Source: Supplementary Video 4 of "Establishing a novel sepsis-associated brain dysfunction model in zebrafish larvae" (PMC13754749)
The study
The authors microinject lipopolysaccharide (LPS, a bacterial endotoxin) into the peritoneal cavity of zebrafish larvae at 5 days post-fertilization to model sepsis, and examine intestine, brain and behaviour 24 h later.

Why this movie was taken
It is one of four videos of intestinal peristalsis in typical larvae: control (Video 1) and LPS at 0.5, 1 and 2 µg per mg body weight (Videos 2 to 4). This one is the 2 µg/mg dose. After injection, larvae were kept in 50 ng/mL Nile Red at 28°C for 24 h and recorded at 6 days; Nile Red fluorescence in the intestine was measured separately in still images. The movie is a single panel that looks like colour transmitted light, showing part of one larva from the side. The strain is not stated for this assay. No clock or scale bar; frame interval and playback speed are not given. Many frames are repeats (2612 frames).

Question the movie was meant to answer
Does the intestine move in this larva, and if so where, how often and how strongly?

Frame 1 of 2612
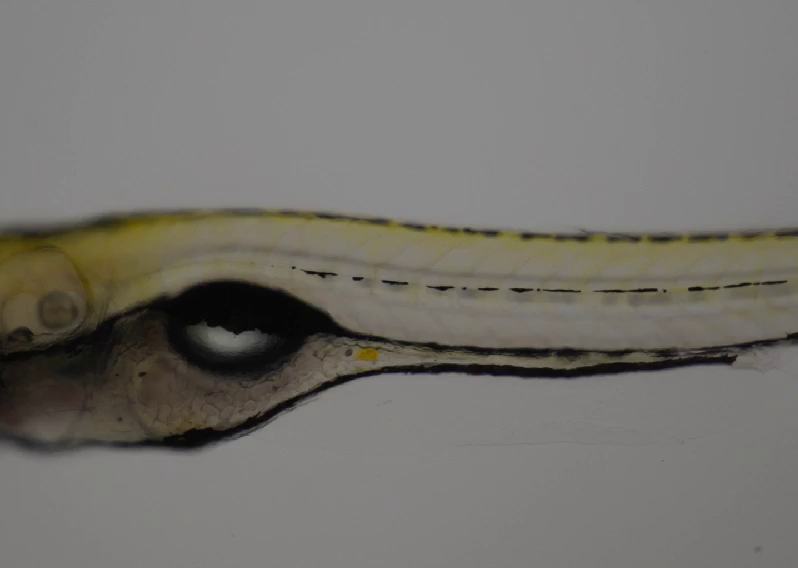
The gut of this 6-day larva is a muscular tube running from the wide intestinal bulb, beneath the swim bladder, through the narrowing mid-intestine to the vent behind. In other work on larvae this age, interstitial cells of Cajal-like pacemakers and enteric neurons coordinate circular and longitudinal smooth muscle, so rings of contraction mix the bulb's contents and push material tailward, even before feeding is established. LPS given 24 h earlier could disturb this through inflammatory signals acting on neurons, muscle or epithelium; the movie probes whether wall movement persists at the highest dose.

The larva has kept its general body plan: the swim bladder is inflated, the muscle segments are orderly, and the otic vesicle still holds its otoliths. The abdominal tissue below the bladder has a cobbled texture, probably folded gut lining or overlying cells, and melanophores hide parts of the gut's upper and lower margins. Where the bulb tapers, a compact coloured mass lies next to a small round body; it may be luminal material carrying Nile Red or bile, though a pigment cell is possible. If luminal, its displacement would help track transport. One frame cannot show whether the wall is contracting or still.

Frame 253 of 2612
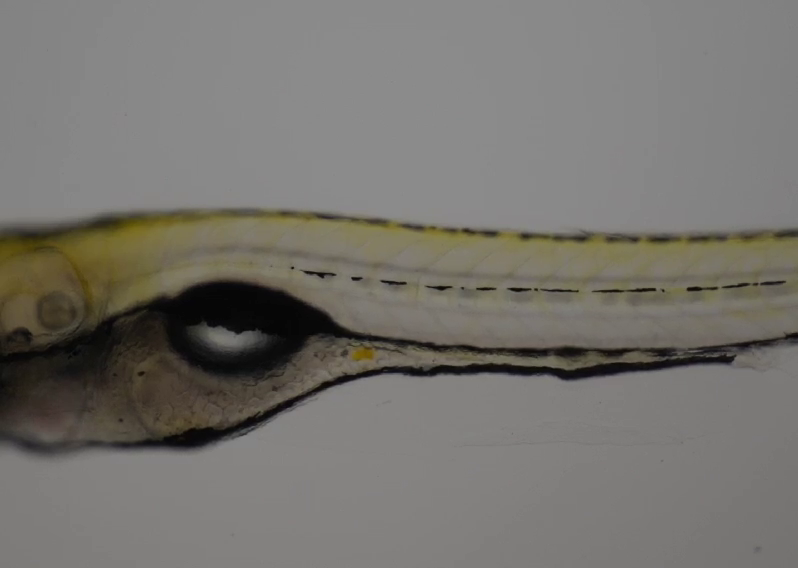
The posterior intestine, in the stretch between the tapering bulb and the vent, is probably contracting locally. Its gently curved ventral margin draws up just headward of one point and becomes a distinct step, with a small bulge left behind it. A second low bulge pushes out nearer the taper, so the tightened stretch lies between two looser ones. The muscle segments and their melanophore stripe barely shift, so a trunk twitch does not explain it. One reading is that circular smooth muscle is squeezing contents both ways; longitudinal shortening that puckers the pigmented body wall would look similar.

The step sharpens around the middle of the interval and persists, but its lowest point stays in place, so this is not yet a travelling peristaltic wave. The coloured mass and the small body beside it slip headward by about a fifth of the mass's length at the very start, farther than the trunk, and then stop. That suggests the interval opened during a gut movement already under way. At this highest LPS dose, some gut-wall movement probably remains, though melanophores hide the lumen and propulsion is unproven.

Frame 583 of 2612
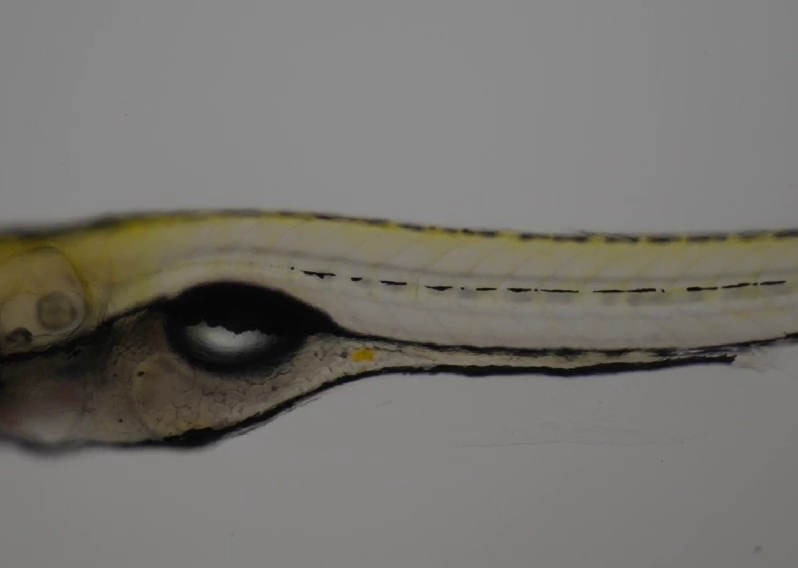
The posterior intestine is relaxing at its first contraction site while a slow wave begins nearer the bulb. The step described earlier softens over the first half of the interval, and the margin there settles into a shallow curve, with the trunk muscle segments and lateral melanophores still. This return supports reversible gut-wall activity rather than a fixed fold or a trunk twitch. Circular muscle headward of the bulge probably loosened, letting the contents and wall tension even out.

The other bulge, just behind the taper, does not flatten in place. It stands out most early in the interval, then lowers and creeps tailward through about a sixth of the distance between taper and vent. That is what a slow tailward wave of tightening and relaxing muscle would produce; other work describes weak constrictions moving tailward at about one cycle per minute in fed and unfed larvae (PMC8821699).

The coloured mass and the small body beside it hold their places, so the wave is not carrying them. At this dose the gut wall can therefore support travelling activity, though transport is not shown.

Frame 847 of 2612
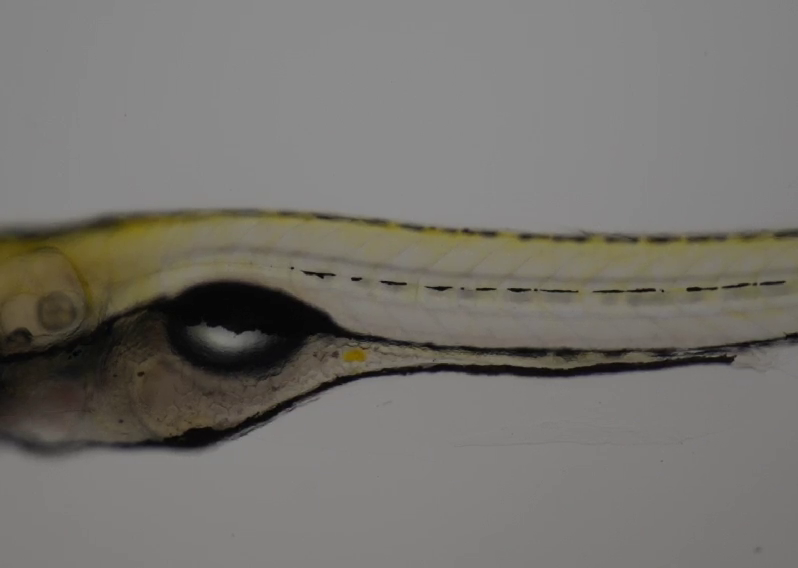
The mid-intestine just behind the bulb is being drawn headward while the trunk stays still. The coloured mass and the small round body beside it hold their places at first, then slide together toward the bulb through the second half, by about a third of the mass's length. The swim bladder and lateral melanophores do not follow, so whole-body drift is ruled out. Lining folds just headward and tissue just behind slide the same way, and the pair keeps its spacing. Longitudinal smooth muscle therefore probably shortened and carried the wall with it, which makes free retrograde flow of contents less likely.

Farther back, the low bulge of the ventral margin keeps creeping tailward and approaches the middle of the hindward gut. Its slow, steady advance fits a tailward wave, as described in healthy larvae (PMC8821699). The lumen is hidden, so whether it pushes contents is unproven, but motility at this dose spans both mid-gut and hind gut.

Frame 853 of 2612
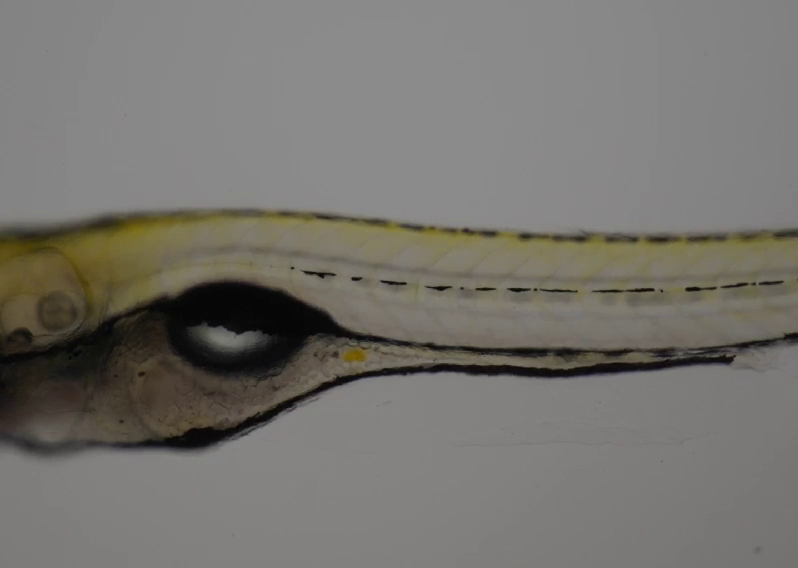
The heart is probably what moves here, not the gut. Just ahead of the liver and below the otic vesicle, the reddish, blood-filled region changes outline within a few frames: the red area shifts and gains a rounder rear border, and the pale patch beneath it becomes more distinct. So fast and local a change fits a chamber filling or emptying as cardiac muscle cycles, although the dark overlying tissue hides which chamber it is. The larva therefore probably still has a beating heart at this highest dose, but two moments give neither a rate nor a measure of output.

The intestine holds its state: the coloured mass stays where its headward slide left it, and the bulb and hindward ventral margin keep their outlines. That is expected over so short an interval, because the earlier gut movements took far longer. Heartbeat could jostle the front of the abdomen, so small, quick shifts there should not be counted as peristalsis.

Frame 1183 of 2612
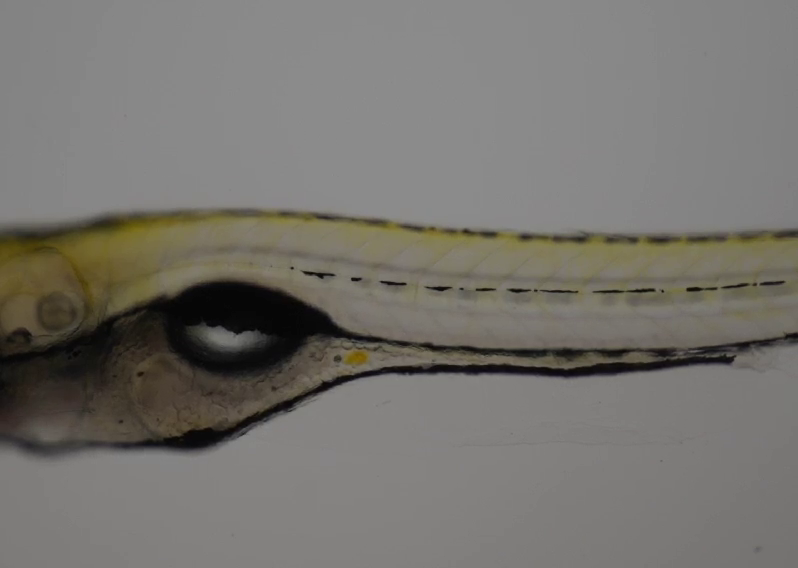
The mid-intestine is swinging back and forth along its axis, with almost no net transport. The coloured mass and the small round body beside it creep slightly farther headward, hold near there through the middle of the interval, then shift tailward together in a quicker step of almost half the mass's length and ease partly back. They finish only slightly tailward of where they began, while the swim bladder and lateral melanophores stay put, so the gut is moving within a still trunk.

The pair keeps its spacing throughout, which favours material attached to, or embedded in, the wall. Longitudinal smooth muscle probably shortened headward, then relaxed, or was pulled back by contraction farther behind. Contents sloshing as one plug remain possible.

As the pair starts back, the ventral margin beneath it draws up slightly, and the raised stretch shifts a little headward along the taper. That could be a faint ring of circular contraction heading for the bulb, but on its own it is barely above the margin's other small changes. At this dose, the larva retains repeated, reversible mid-gut movement, while propulsion remains undemonstrated.

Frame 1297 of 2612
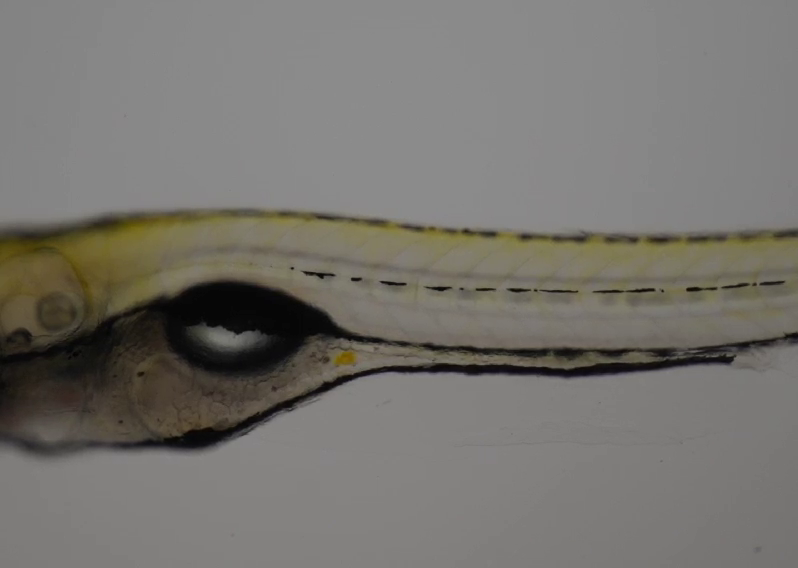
The mid-intestine is being drawn headward again, reversing the quicker tailward step seen earlier. The coloured mass and the small round body beside it glide together toward the bulb in one smooth movement, covering about half the mass's length, without turning back by its end. The swim bladder and lateral melanophores hold still, so the gut is moving within a quiet trunk.

The headward limit comes roughly 330 movie frames after the previous one, which suggests rhythmic activity, probably longitudinal smooth muscle just behind the bulb shortening under pacemaker or enteric-neuron drive. The pair again keeps its spacing, which fits carried wall or attached tissue.

The ventral margin just behind the pair draws up in the later part of the interval, so circular muscle there is probably tightening as the gut nears its headward limit. Contents squeezed headward from that stretch as one plug could then move the pair as well. The gut nearer the vent barely changes. At this dose the larva still generates recurring gut movement, though not demonstrated tailward propulsion.

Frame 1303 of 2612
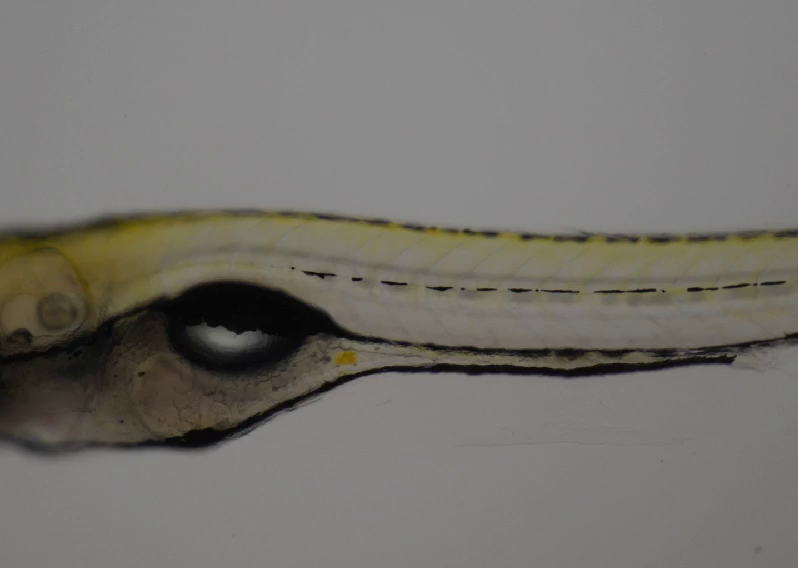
The heart is probably cycling again while the gut pauses between its slower movements. In the blood-filled region ahead of the liver, the reddish patch along the rear fades within a couple of frames, leaving the red tint lower and farther forward, where it merges with the pale patch beneath. The otic vesicle, liver outline and swim bladder shift only marginally, far too little to explain the change. A chamber emptying, or blood passing from atrium to ventricle, would fit, but the overlying tissue hides the chamber borders. This second rapid change in the same place strengthens the earlier heartbeat reading, without giving a rate or output.

The coloured mass and the small body beside it stay at the headward position they had just reached, and the bulb and hindward ventral margin are unchanged. So brief a hold does not show that gut activity has stopped, and the heart's movement is not visibly dragging the mid-intestine along, which supports a gut origin for its earlier slides.

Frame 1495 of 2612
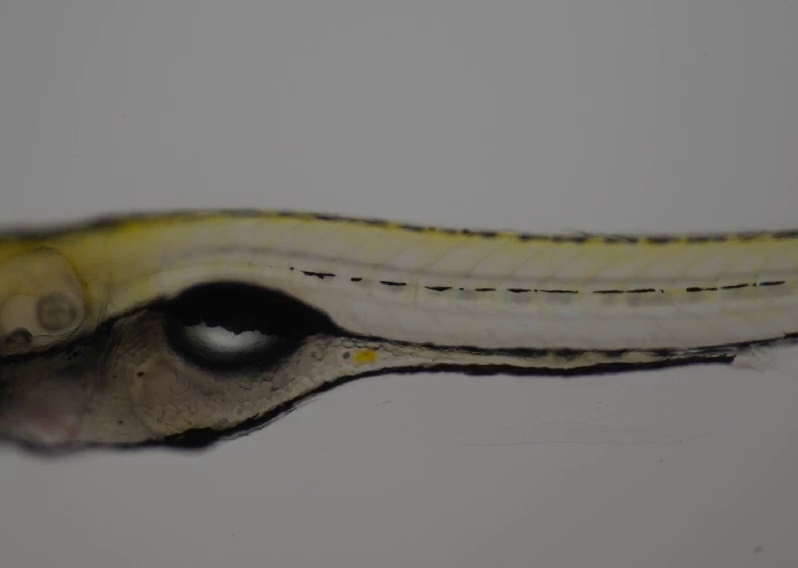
The mid-intestine returns tailward in its largest movement so far, completing another back-and-forth cycle. The coloured mass and the small round body beside it stay nearly still at first, creep toward the vent, then move fastest late in the interval before easing slightly headward at the end. The swing covers about one full length of the mass, while the swim bladder and lateral melanophores hold their places, so the gut is again moving within a still trunk.

The ventral margin just behind the pair is most drawn up as the return begins, and it lets go as the pair swings back into that stretch. Circular muscle there therefore probably tightened and then relaxed, in step with longitudinal muscle nearer the bulb releasing the wall. The lining of the rear bulb follows only slightly and the tissue behind the pair about a third as far, so the movement is concentrated near the taper. Deformable luminal contents released by the relaxing ring could look similar.

The pair stays close together without passing into the narrow hindward gut, where the margin shows only a very low bulge. At this dose, coordinated mid-gut activity recurs, but net propulsion is still not shown.

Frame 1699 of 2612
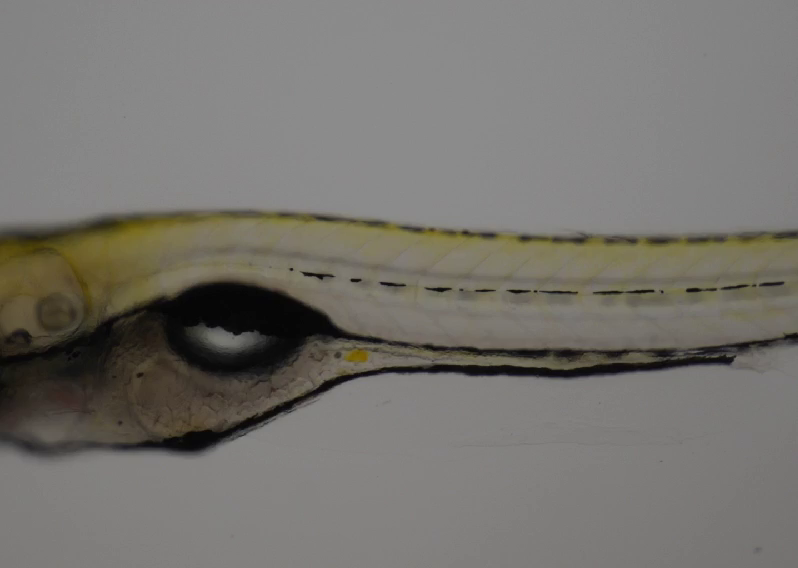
The mid-intestine has begun a third headward excursion and is only partway back, so the back-and-forth activity is recurring. The coloured mass and the small round body beside it glide toward the bulb over the first half, by about two thirds of the mass's length, pause near their headward limit, then ease tailward, recovering just under half the distance. That limit again comes about 310 movie frames after the previous one, so the rhythm is fairly regular. The swim bladder and lateral melanophores barely move along the body axis, which places the movement in the gut.

A low outward bulge of the ventral margin shifts headward along the taper, while the margin just behind the pair draws up again as the pair reaches its headward limit. Together they fit a contraction starting near the taper and pushing a loosened stretch toward the bulb. Farther back, a much fainter ripple drifts tailward.

The bulb lining also shows more distinct folds and its rear ventral margin looks straighter, perhaps from wall tightening, though a slight focus change could contribute. At this dose, rhythmic mid-gut motility persists, without demonstrated onward transport.

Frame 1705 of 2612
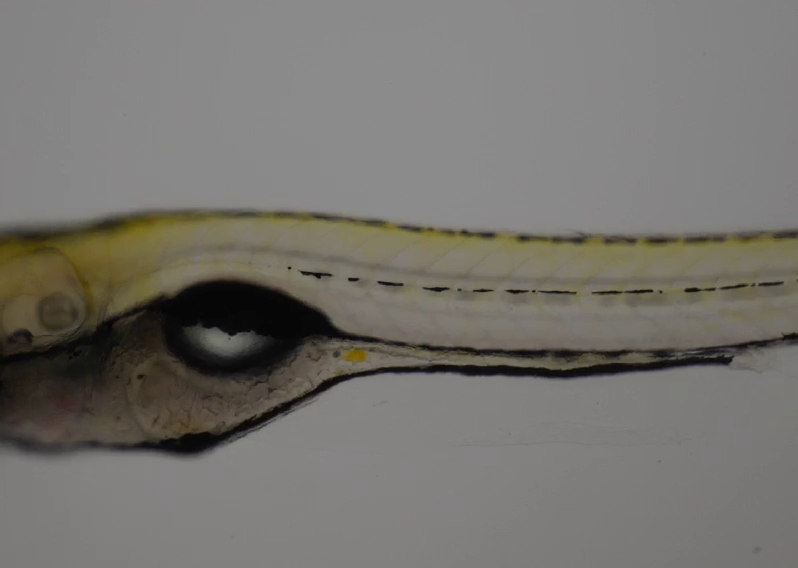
The larva probably makes a small skeletal-muscle movement here, rather than a gut movement. Within a few frames the swim bladder, lateral melanophores and coloured mass all shift slightly headward, while the otolith edges the other way. The tissue between ear and bladder is therefore slightly compressed or bent, and fine, roughly vertical streaks become clearer there. They could be creased body wall or a pectoral fin changing position. A weak twitch of axial or fin muscle would explain so fast and widespread a change; gut muscle would not be expected to carry the trunk with it.

The mass and small round body keep their place relative to the trunk, so this shift should not count toward the mid-gut rhythm. The hindward ventral margin keeps its shape. The blood-filled region ahead of the liver also changes in outline, probably from heart motion, but the body movement could contribute. Some body movement at this dose seems likely, but one small shift says little about behaviour.

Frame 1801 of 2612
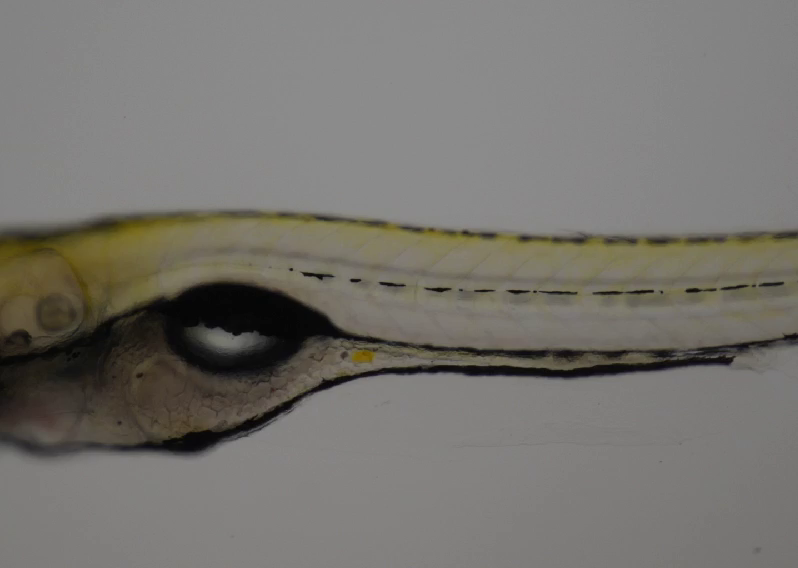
A ring of contraction is probably travelling headward along the taper, as the mid-intestine drifts back tailward from its third excursion. The ventral margin is first drawn up beneath the coloured mass; the raised stretch then advances toward the rear bulb and deepens as it goes. Circular smooth muscle tightening in sequence would produce this. It would press contents of the taper back into the bulb, which favours mixing over onward transport.

The trunk springs back first: the swim bladder and lateral melanophores recover most of their small headward shift early, which fits a brief skeletal-muscle twitch. The mass and the small round body beside it keep moving tailward after that, well beyond what trunk recoil can explain. Unlike the two earlier returns, this one is gradual and has no quick step. It probably reflects longitudinal muscle relaxing behind the advancing ring.

The bulb's cobbled folds look clearer, possibly because the wall beside them is changing shape or through slight focus change. The hindward margin stays nearly still. Renewed changes in the reddish region ahead of the liver remain consistent with a beating heart.

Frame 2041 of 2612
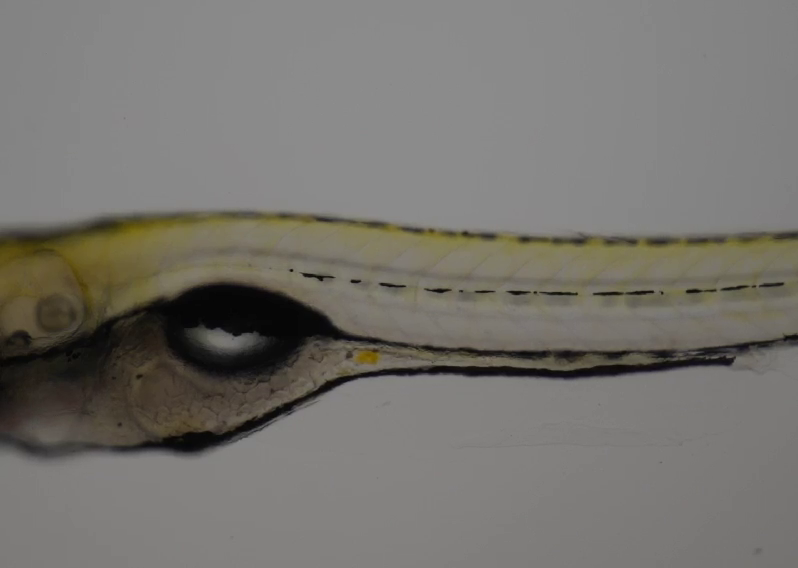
The contraction ring completes its headward run into the rear bulb, while the mid-intestine makes only a weak fourth swing. Early in the interval the dent in the ventral margin moves from the taper onto the rear wall of the bulb, where it is deepest, and then fades. The rear margin later bows outward again, and near the end the margin beneath the coloured mass draws up once more, so another ring is probably starting about 315 movie frames after the last.

The mass and the small round body beside it creep tailward, slip slightly headward past the middle of the interval, then ease tailward and finish about a quarter of the mass's length nearer the vent. The trunk does not follow along the body axis. The swing is much smaller than the previous three, although its headward limit falls close to the expected time. The rhythm therefore persists while the axial sliding weakens, as if fewer longitudinal muscle cells were contracting together; one cycle cannot implicate LPS.

The hindward margin barely changes, so the small tailward gain is not convincing transport. The reddish region ahead of the liver ends paler, consistent with a beating heart.

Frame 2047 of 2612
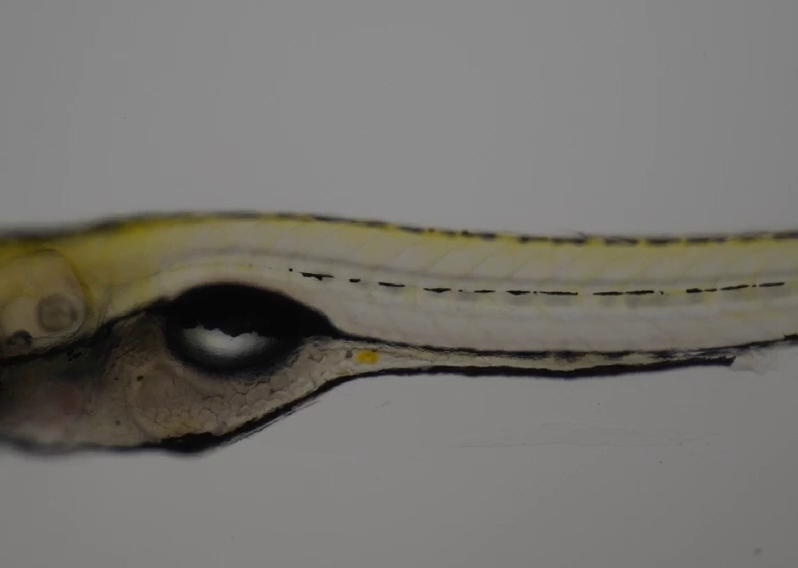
The heart is probably cycling again while the mid-gut rests. Ahead of the liver, the blood-filled region goes from a faint, diffuse tint to a more compact reddish area with a rounded rear border, and it keeps some of that tint at the end. This fits a chamber filling with blood, and it resembles the change seen near the first headward slide. The small pigment spots at the front of the liver shift slightly in different directions, as if neighbouring tissue were being nudged rather than carried along whole. The chamber borders are still hidden, so neither rate nor output can be judged.

The swim bladder edges very slightly headward while the otolith moves a little the other way, and the fine streaks between them change. A weak skeletal-muscle or pectoral-fin movement, smaller than the earlier twitch, could explain this.

The coloured mass and small round body barely move, by no more than the bladder does, so no new gut excursion has started. The hindward margin is also unchanged.

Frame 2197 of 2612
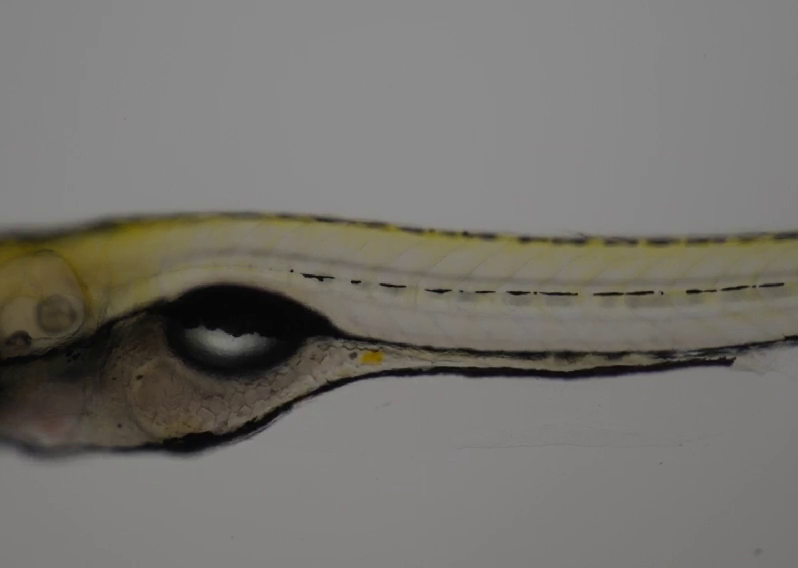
A second ring of contraction is probably travelling headward from the mid-intestine toward the bulb, and the rear bulb swells ahead of it. The drawn-up stretch of ventral margin moves steadily from beneath the coloured mass along the taper, deepening as it nears the bulb. In front of it the rear ventral margin, nearly straight at first, bows outward, most clearly in the second half. Circular muscle tightening in sequence probably presses contents into this looser stretch, though local relaxation of the bulb wall would also help it bow. The cobbled folds beside it become distinct as the wall changes shape.

This repeats the earlier headward ring, so the pattern is recurring. In the bulb such retrograde waves would mix contents and not send them on.

The mass and small round body creep tailward together by roughly a fifth of the mass's length, nearly all of it relative to the trunk, probably as longitudinal muscle relaxes behind the ring. The hindward margin is unchanged, so tailward propulsion remains unproven. The blood-filled region fades and then reappears paler and farther forward, consistent with continued heartbeat.

